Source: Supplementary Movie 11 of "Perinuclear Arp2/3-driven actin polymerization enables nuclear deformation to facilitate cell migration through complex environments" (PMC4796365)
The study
The authors let immature mouse bone-marrow-derived dendritic cells migrate on their own through microfabricated channels with narrowings of defined size, and test which parts of the cytoskeleton matter when the cell and its nucleus meet a narrowing.

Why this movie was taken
It follows the motor protein myosin IIA in live cells from Myosin IIA-GFP knock-in mice. Green is myosin IIA-GFP; red is Hoechst (DNA), marking the nucleus. The constrictions are 15 µm long with a 2 µm x 3.5 µm cross-section. The file opens with a text card, shows migrating cells, then zooms on a single cell. In the zoom the upper strip is the green/red merge and the lower strip is Hoechst alone in grey. The channel walls and constriction may not be visible in fluorescence. The printed clock is hours:minutes and reads 00:28 in the last frame; it may restart for the zoom. The frame interval is not stated for this movie. Scale bar in the zoom 15 µm.

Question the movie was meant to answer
Where is myosin IIA in the cell, relative to the nucleus and the cell's two ends, before, during and after the cell meets a constriction?

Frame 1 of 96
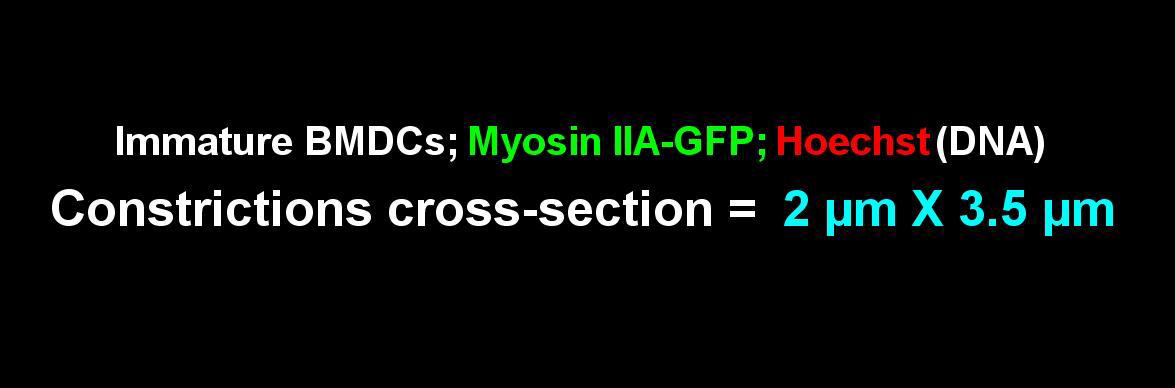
Immature dendritic cells patrol tissue by squeezing through gaps often narrower than their own nucleus, and this movie asks where their main contractile motor, myosin IIA, sits while they do it. Myosin IIA assembles into bipolar filaments that slide actin filaments past each other, generating cortical tension and contraction. In dendritic cells and other fast amoeboid cells, earlier work finds it often enriched at the rear, where it can retract the tail and push the contents forward, while branched Arp2/3-nucleated actin typically dominates toward the front; in immature dendritic cells, myosin IIA can also move transiently to the front. The nucleus, the largest and stiffest organelle, is expected to limit passage through a 2 µm x 3.5 µm opening. Myosin could help by pushing from behind, pulling from ahead or squeezing around the nucleus, and each predicts a different location, although location alone cannot prove force. Because the GFP is knocked in, the signal should follow myosin IIA at near-native levels, while Hoechst reports nuclear position and shape.

So far only the title card is shown, naming the cells, the two labels and the constriction size. No cell is visible yet, so myosin position, nuclear shape and direction of travel remain unknown.

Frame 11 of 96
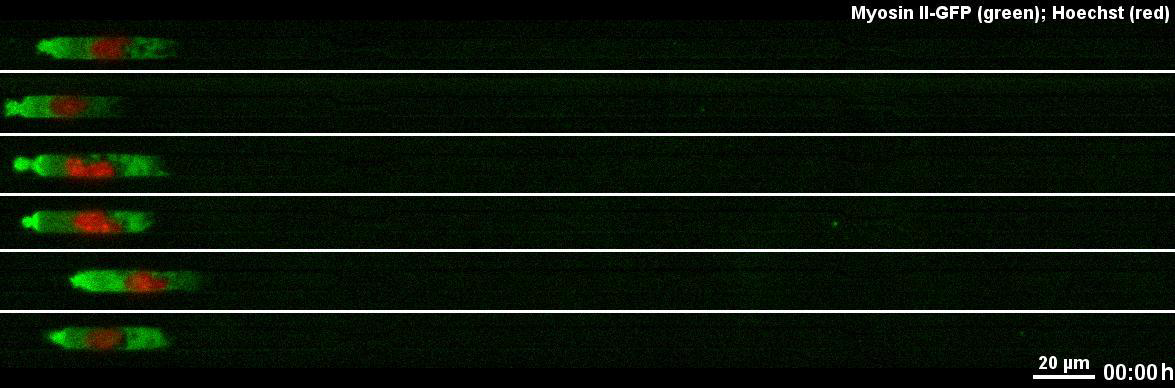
Six dendritic cells are already polarised along their channels at clock zero, with myosin IIA concentrated at one tapered end. In several cells that end narrows into a bright knob, resembling the contractile tail (uropod) of other amoeboid leukocytes. It is probably the rear, where actomyosin would retract the membrane and raise pressure on the contents, but a single time point cannot prove direction.

Myosin IIA is not confined there. The cells differ in how much lies beyond the nucleus: some hold a substantial patchy pool in the opposite half, while others are dim toward that tip. That fits the movable front pool described in immature dendritic cells, though a diffuse, unassembled fraction or uneven cell thickness could also contribute.

The nuclei sit near mid-cell, and some look lobed or indented. They still span much of the cell's width, so none is clearly squeezed into a 2 µm gap, and this is probably the pre-constriction baseline.

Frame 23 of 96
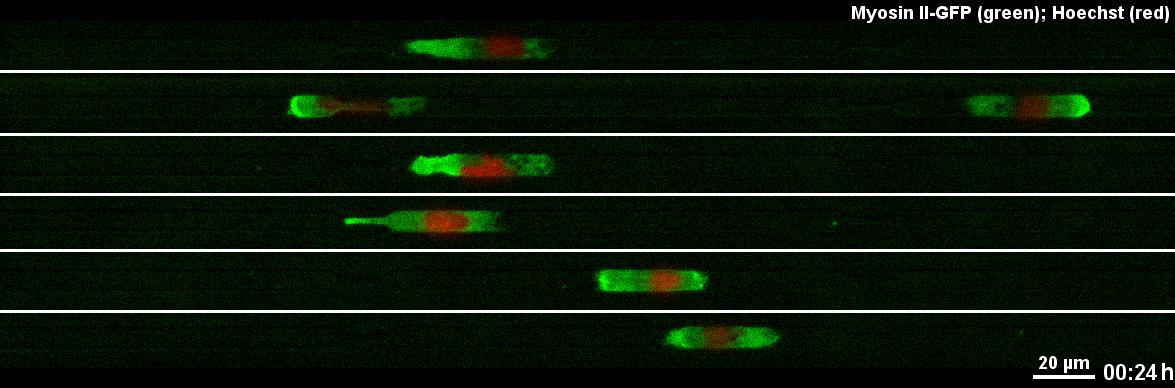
The bright tapered end was indeed the rear: all six cells advance with it trailing. In the second channel, another cell enters from the far side and moves the opposite way, again bright end last, so the polarity follows the cell rather than the channel.

Each cell sends a thin front through the constriction, then its nucleus is drawn into a strand and rounds up beyond. During this squeeze myosin IIA is strongest behind the nucleus, with a dimmer, variable front pool. In the first channel, the nucleus-free thread at 00:08 carries clear myosin, but signal in the same gap falls more than tenfold when the nucleus fills it at 00:18, so no myosin sheath builds there. That favours rear contraction pushing the nucleus, but doesn't exclude pulling or actin acting around it.

Timing varies. Five cells clear their nuclei by 00:20; the first withdraws its front before passing. The fifth backs up about 5 µm at 00:04 to 00:08, its front myosin briefly brighter than its rear, before re-advancing with a dim front. The fourth cell's nucleus is through by 00:10, yet its myosin-rich rear lags until about 00:24. The second cell's nucleus is still stretched at 00:24 despite a bright rear, so rear myosin alone doesn't guarantee quick passage.

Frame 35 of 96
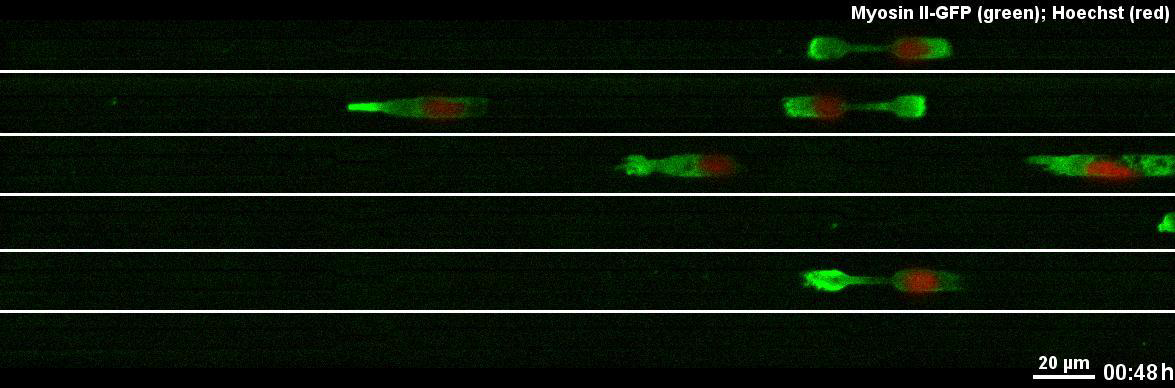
The cells now meet a second constriction, and the same sequence repeats: front through, nucleus drawn into a strand and rounding up beyond, myosin-rich rear last. In the fourth and sixth channels the nucleus passes within roughly 4 to 8 minutes. The oppositely moving cell does the same in reverse, its bright myosin cap still trailing as its nucleus crosses.

The front pool needs more weight than I gave it: in the third channel's lead cell, myosin IIA at 00:36 is brightest in the bulb ahead of the constriction, with the nucleus still behind, and the rear cap brightens by 00:38 as the nucleus enters. The sixth cell also has a strong front pool, but the fifth passes with a dim one. Front myosin therefore seems permitted but not required. The fifth cell's rear grows brighter as it shortens while its total myosin signal barely changes, so existing motor is being concentrated, by contraction or crowding, rather than more being recruited.

The second cell's nucleus stays stretched until about 00:40 despite a persistent rear cap, then clears by 00:46. The first cell, whose nucleus took at most 4 minutes to thread and clear the previous gap, now needs about 12, from 00:36 to 00:48, also with a clear rear cap. Something besides rear myosin or a fixed nuclear stiffness, perhaps perinuclear actin, probably sets that delay.

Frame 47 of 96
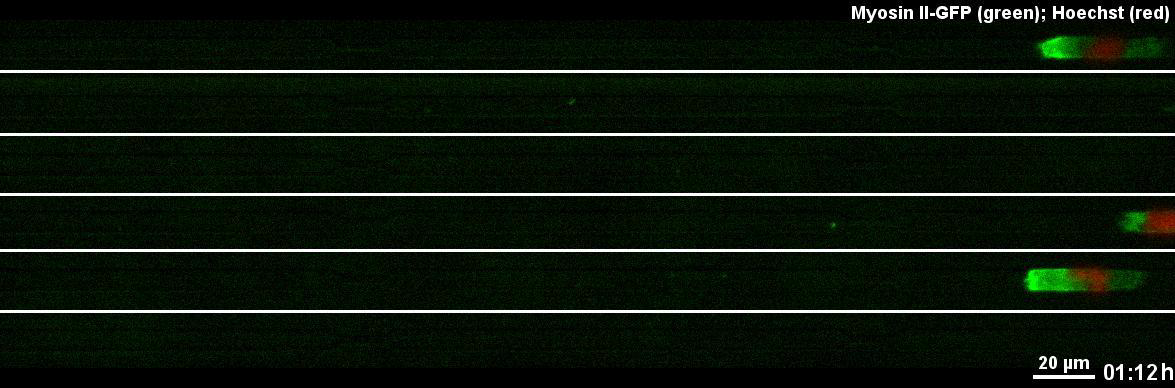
The striking event is a reversal, and myosin IIA redistributes before the cell turns. In the oppositely moving cell of the second channel, whose nucleus had already crossed, the leading-end pool has brightened by about half between 00:40 and 00:48 while the cell is nearly stationary, so both ends are strongly marked until 00:52. The nucleus then recrosses between 00:52 and 00:56, and the new rear is already the brighter end by 00:54. The motor thus redistributes ahead of the turn, as a cause of the new polarity would, though an upstream signal could drive both. The approaching cell is still more than 60 µm away at 00:52, so direct contact did not trigger it.

The first channel's cell fits this: while its rear lags until about 01:00, myosin also marks the front rim, then becomes mainly rear-weighted as it leaves. Two-ended myosin may accompany hesitation, but a dominant rear pool doesn't guarantee speed: after its release the fifth cell crawls at only about 2 to 3 µm/min behind a bright rear.

The previously delayed second cell, with a dim front, starts threading its nucleus at 01:00 and has cleared it by 01:04. This again argues against fixed nuclear stiffness as the cause of its earlier delay. The fifth cell's rear compacts into a knob and pulls free by 00:56; its peak then dims by about a fifth while total rear signal stays similar, so compaction explains much of the earlier brightening.

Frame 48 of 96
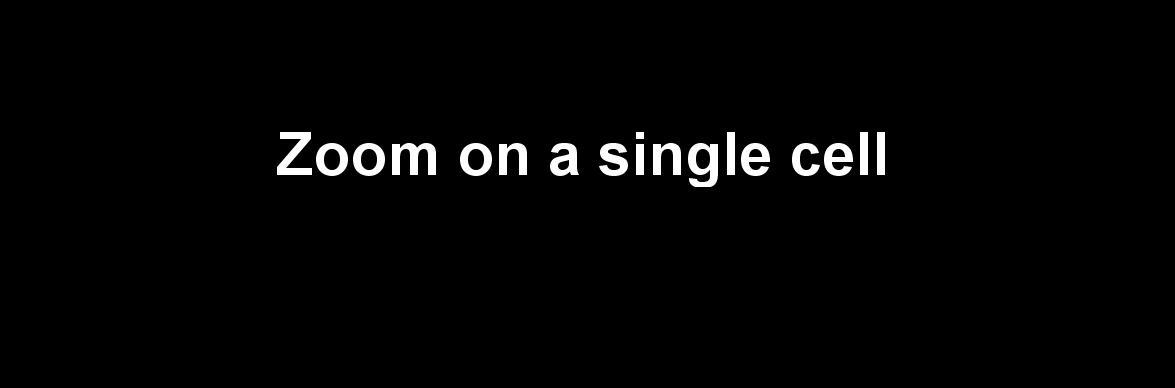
No new cell behaviour appears here: a text card closes the six-channel survey and introduces a single cell at higher magnification. In the survey's last view, at 01:12, the first and fifth cells keep myosin IIA concentrated behind a nucleus that spans much of the cell's width, with a dimmer pool ahead. Rear weighting therefore persists away from the constrictions, so it is probably part of the cell's ordinary migratory polarity rather than a response made only to squeeze the nucleus.

The cell at the far edge of the fourth channel does not add to that case. The lead cell left this channel by about 00:50 and the channel stayed empty, so this one has just come in from the far side, and the patchy myosin pool in view probably lies at its leading end, ahead of the nucleus. Its rear is out of sight and one view cannot prove its direction.

The zoom can test what the survey left open: whether myosin rises behind the nucleus before it deforms, as a pushing role would predict, or only as the rear shortens, and whether any gathers ahead of or around the narrowed nucleus. One cell cannot show how typical its sequence is.

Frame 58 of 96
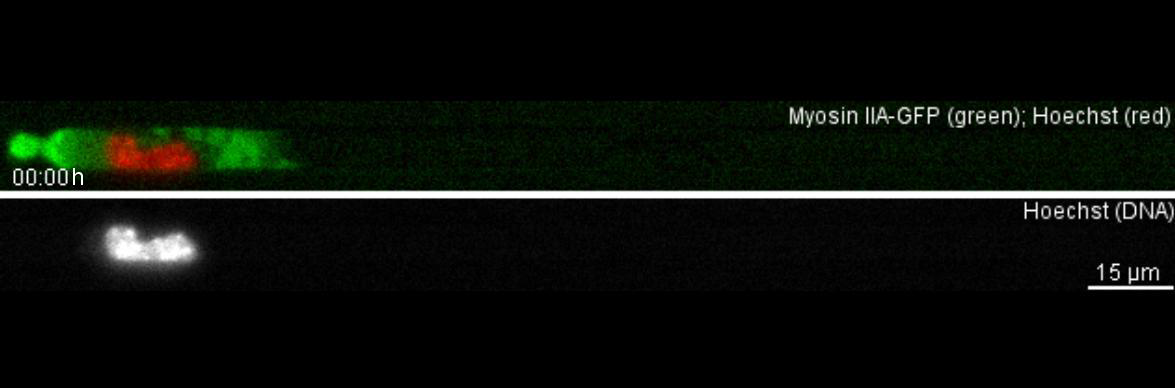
The zoomed cell starts with myosin IIA already weighted to its probable rear, while its nucleus is not yet drawn into a strand. Its shape and myosin pattern match the third channel's lead cell at clock zero, so this is probably a closer look at a cell already surveyed rather than a new one. The motor is brightest in a rounded terminal knob and the cap just ahead of it. The neck between them is only a few micrometres long, much shorter than the 15 µm constriction, so local actomyosin contraction of the tail (uropod) is a likelier cause than the channel. Rear enrichment therefore precedes the squeeze here, as a pushing role needs, but ordinary polarity would look the same.

A second, patchier pool lies ahead of the nucleus. Its dark gaps may be macropinosomes, the large fluid-uptake vesicles abundant in immature dendritic cells, where earlier work links front myosin IIA to antigen uptake [PMC4491822].

The nucleus is about 16 µm long and notched, so indentation need not come from the constriction. A small myosin patch lies beside it, without a continuous perinuclear band.

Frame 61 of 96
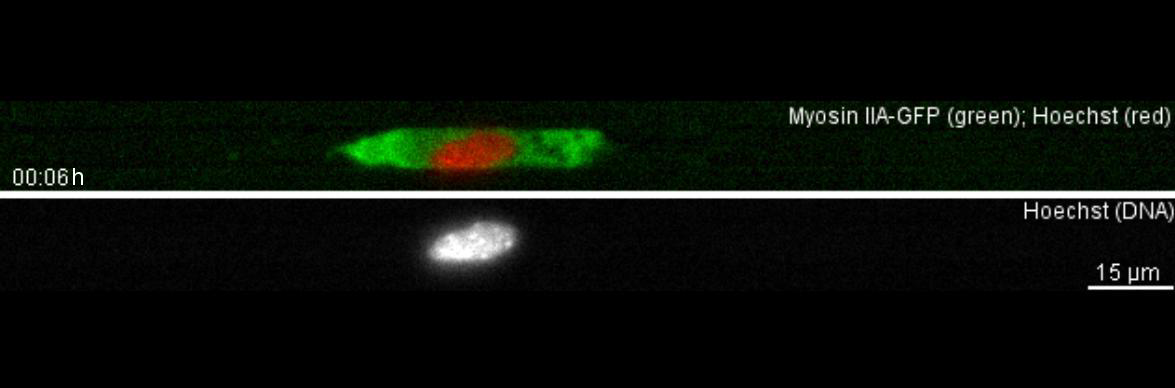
The cell is running freely along the channel, and its movement confirms that the brighter myosin IIA pool is at the rear. The nucleus advances about 55 µm in 6 minutes, roughly 9 µm/min, at a fairly steady pace, while cell length stays near 50 µm, so the rear retracts about as fast as the front extends. The terminal knob is lost into a thin tail by 00:02, and by 00:06 the rear is a short, bright myosin cone, as expected if actomyosin is pulling in the uropod.

The front pool persists at this speed, which weakens my idea that two-ended myosin accompanies hesitation. Its round dark gaps, clearest at 00:02 and rearranging afterward, look more like vesicles, probably macropinosomes, but a fluid marker would be needed to tell.

The nuclear notch smooths into an oval by 00:04, so that deformation was reversible. The nucleus is still wide, so this rear-weighted pattern is a pre-squeeze baseline.

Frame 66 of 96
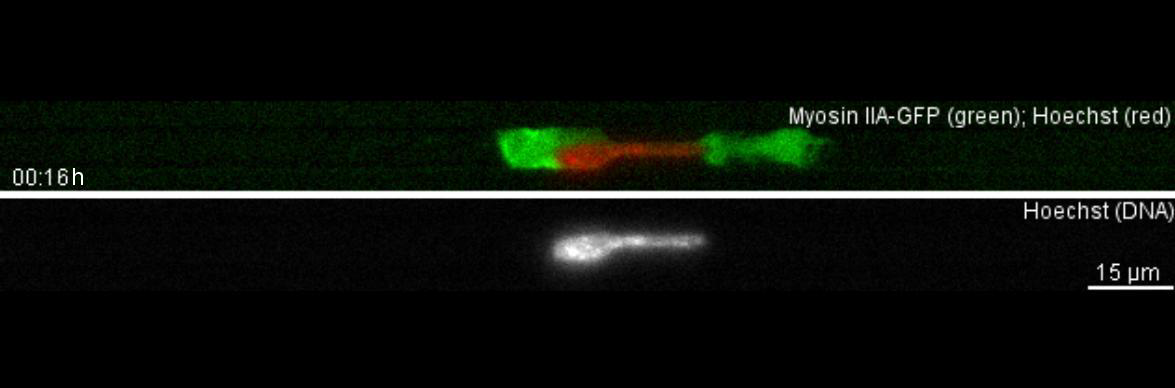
The nucleus stalls at the constriction, then enters it abruptly, with myosin IIA mainly behind it. The front, still carrying myosin, threads the opening by 00:08 and forms a bulb beyond. From 00:10 to 00:14, the nucleus stays wide at the entrance and the bulb barely advances, though the rear pool is already strong, so rear enrichment alone doesn't set the moment of entry.

The tail pulls in about 3 µm by 00:14, before the nucleus yields, and the rear's mean myosin signal rises about a tenth with little change in its total. The motor is thus being concentrated as the rear contracts, more than newly recruited. By 00:16 the nucleus is about 27 µm long, with a 15 µm strand filling the constriction; the rear is blunt and compact, with myosin brighter along its edges and beside the nuclear base. This fits cortical contraction and pushing. The front simultaneously gains about 14 µm, so pulling or cytoplasm displaced forward could contribute.

No myosin sheath forms around the strand: signal inside the constriction falls about sixfold between 00:14, when only a cytoplasmic thread filled it, and 00:16, when the nucleus does. Myosin squeezing the nucleus from its sides is therefore unlikely here, leaving perinuclear actin, unlabelled here, a plausible helper.

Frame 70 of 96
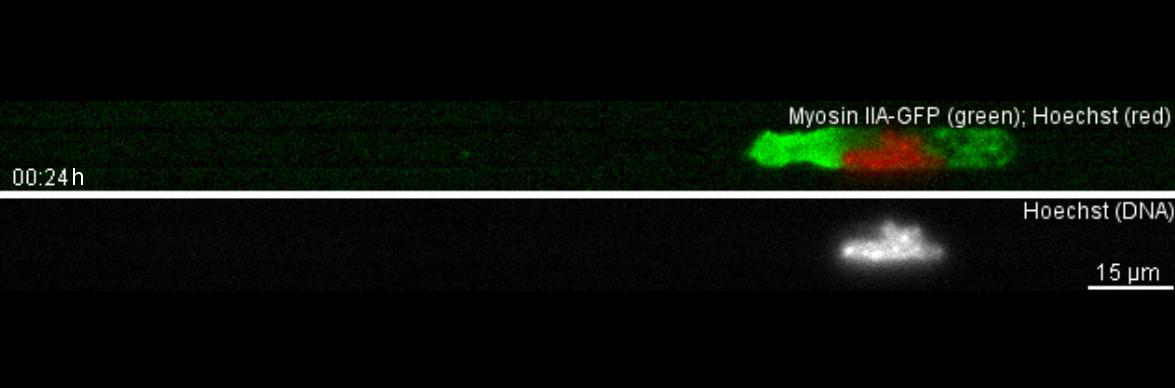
The nucleus finishes its squeeze within about four minutes of entering, and then the myosin-rich rear becomes the last part holding the cell. At 00:18 chromatin has emptied forward into a bulb beyond the constriction, with myosin IIA still capping the nucleus's trailing end, which fits a push from behind. By 00:20 the nucleus has recoiled to an oval about 15 µm long, showing the elongation was largely reversible.

The bright rear then lags as a compact knob on a thin, dim tether, yet the nucleus keeps advancing at 3 to 4 µm/min. Direct pushing by adjacent rear myosin is unlikely at that stage; front traction or cytoplasmic pressure could carry it.

By 00:22 the rear is thinning into the constriction. Its release by 00:24 is abrupt: the rear jumps about 28 µm, the cell shortens to about 47 µm and its front surges, probably freed from tethering. Myosin stays rear-weighted, with a dimmer, gap-filled front pool. The nucleus is lobed again although the whole cell is clear, so confinement isn't needed for that shape.

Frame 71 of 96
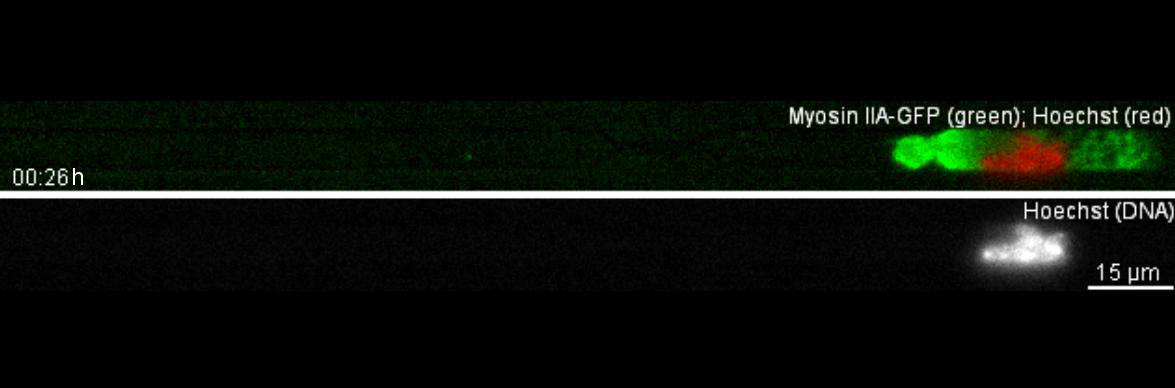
The freed cell resumes coordinated running, with myosin IIA in much the same arrangement as before the constriction: dominant at the rear, with a dimmer, gap-filled pool ahead of the nucleus. Front, nucleus and rear all advance about 23 to 26 µm in two minutes, roughly 12 µm/min, while cell length stays near 47 µm. Stored tension from the tethered tail may have helped the previous jump, but recoil alone would shorten the cell, so this step more likely reflects front extension matched by rear retraction. It exceeds the earlier 9 µm/min, though one interval cannot show a lasting speed-up.

The rear again pinches into a myosin-rich terminal knob and cap, as at the start of the zoom. Its return in open channel supports local contraction of the uropod. The nucleus shortens from about 18 to 15 µm but stays lobed, with a narrow trailing end; myosin still forms no obvious band around it.

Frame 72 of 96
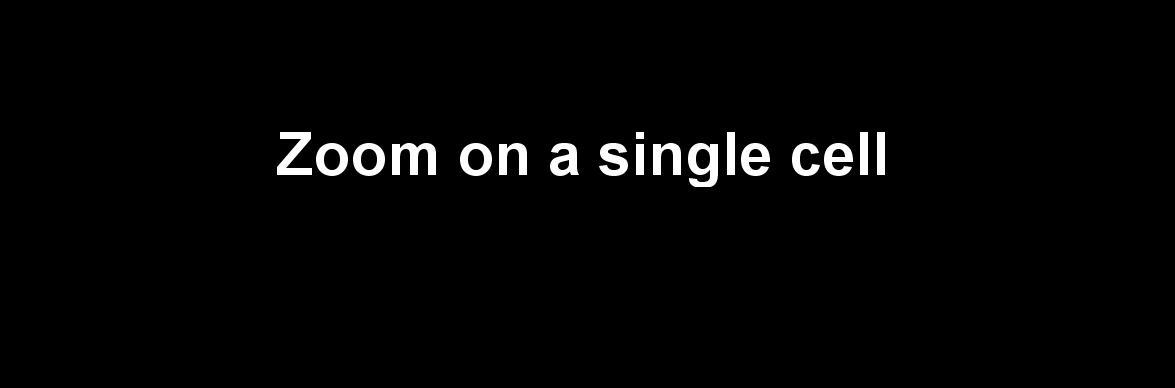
No new cell behaviour is shown here: a second card introduces another single-cell zoom, so the first cell's record ends at 00:26, with the cell running freely. That cell kept myosin IIA rear-weighted before, during and after the squeeze, with a dimmer front pool and no visible band around the nucleus. Its nucleus nevertheless waited several minutes at the entrance behind an already strong rear pool, so the motor's position fits pushing without explaining when the nucleus yields.

If the next zoom follows a different cell rather than replaying this one, it can test what one example could not: whether the stall and then abrupt entry recur, whether myosin brightens at the nuclear base before the nucleus deforms, and whether the front pool is as strong. Agreement would make the sequence more general, but blocking myosin would still be needed to show that it drives passage.

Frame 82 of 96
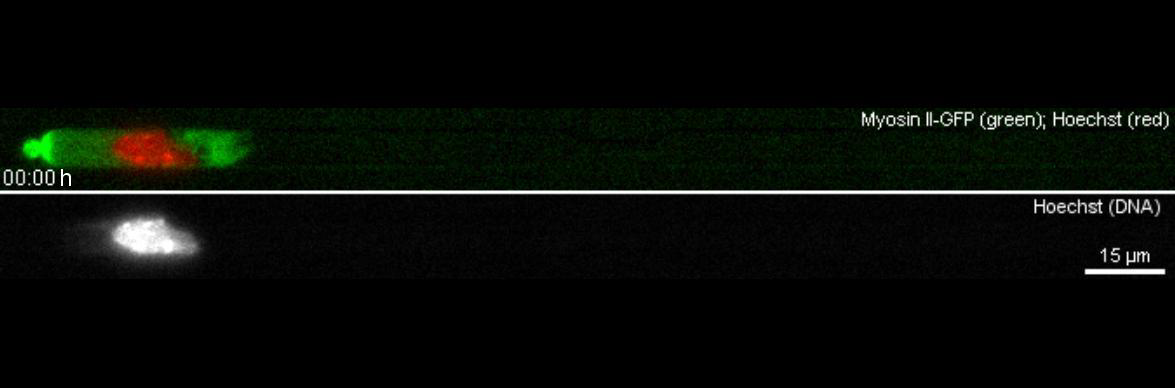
This is a different cell from the first zoom: its nucleus tapers forward into a leading lobe and its cytoplasm behind the nucleus is more even. Its shape and myosin pattern match the fourth channel's cell at clock zero, so it is probably that surveyed cell seen closer. It can test the first zoom's sequence, although it adds no cell to the survey.

Before the squeeze, the strongest myosin IIA does not touch the nucleus. It fills a terminal knob and cap about 8 µm long, and a similar length of cytoplasm with dimmer, even signal separates this from the nucleus. Any push from this pool would therefore have to travel through cytoplasmic pressure or the connecting cortex, not by direct contact. A faint Hoechst haze, roughly a tenth of nuclear brightness, extends into this dim zone behind the nucleus, unlike in the first zoomed cell. It may be an organelle or ingested material that takes up the dye, and its volume could also exclude myosin.

The nucleus is about 16 µm long, with a broad trailing body and a narrower, dimmer leading lobe beside a notch, while the cell body keeps its full width. This suggests internal forces or an existing nuclear lobe rather than confinement by the constriction. A patchy myosin pool lies ahead of it.

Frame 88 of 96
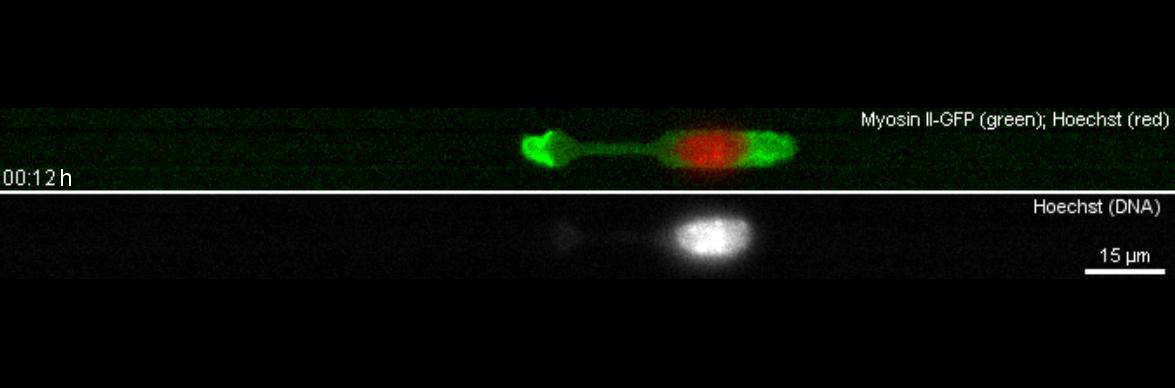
This cell's nucleus crosses without the stall seen in the first zoom. The cell approaches at about 13 µm/min and threads a myosin-containing front into the constriction by 00:06. Its nucleus, forked into two leading lobes in open channel at 00:04, tapers at the entrance; it is a strand by 00:08 and an oval about 15 µm long beyond it by 00:10. A long entry delay is therefore not inherent to this gap size.

As the nucleus narrows between 00:06 and 00:08, the rear myosin IIA cap brightens back to its starting level with little change in total rear signal. That fits compaction timed with a push, but about 7 µm of dim cytoplasm still separates cap and nucleus, so any push must be transmitted by pressure or cortex. A dimmer but substantial front pool leaves pulling possible. Myosin in the gap falls about sevenfold when the nucleus fills it and partly recovers at 00:10, arguing against a myosin sheath. The cap stays bright to 00:12 as the rear body shrinks, probably emptying and retracting the tail, while the nucleus slows to about 2 µm/min.

The faint Hoechst-positive zone that travelled behind the nucleus is left behind at 00:10 as a separate body about 8 µm wide in the rear. It was there before the squeeze, so it is unlikely to be chromatin torn off by it.

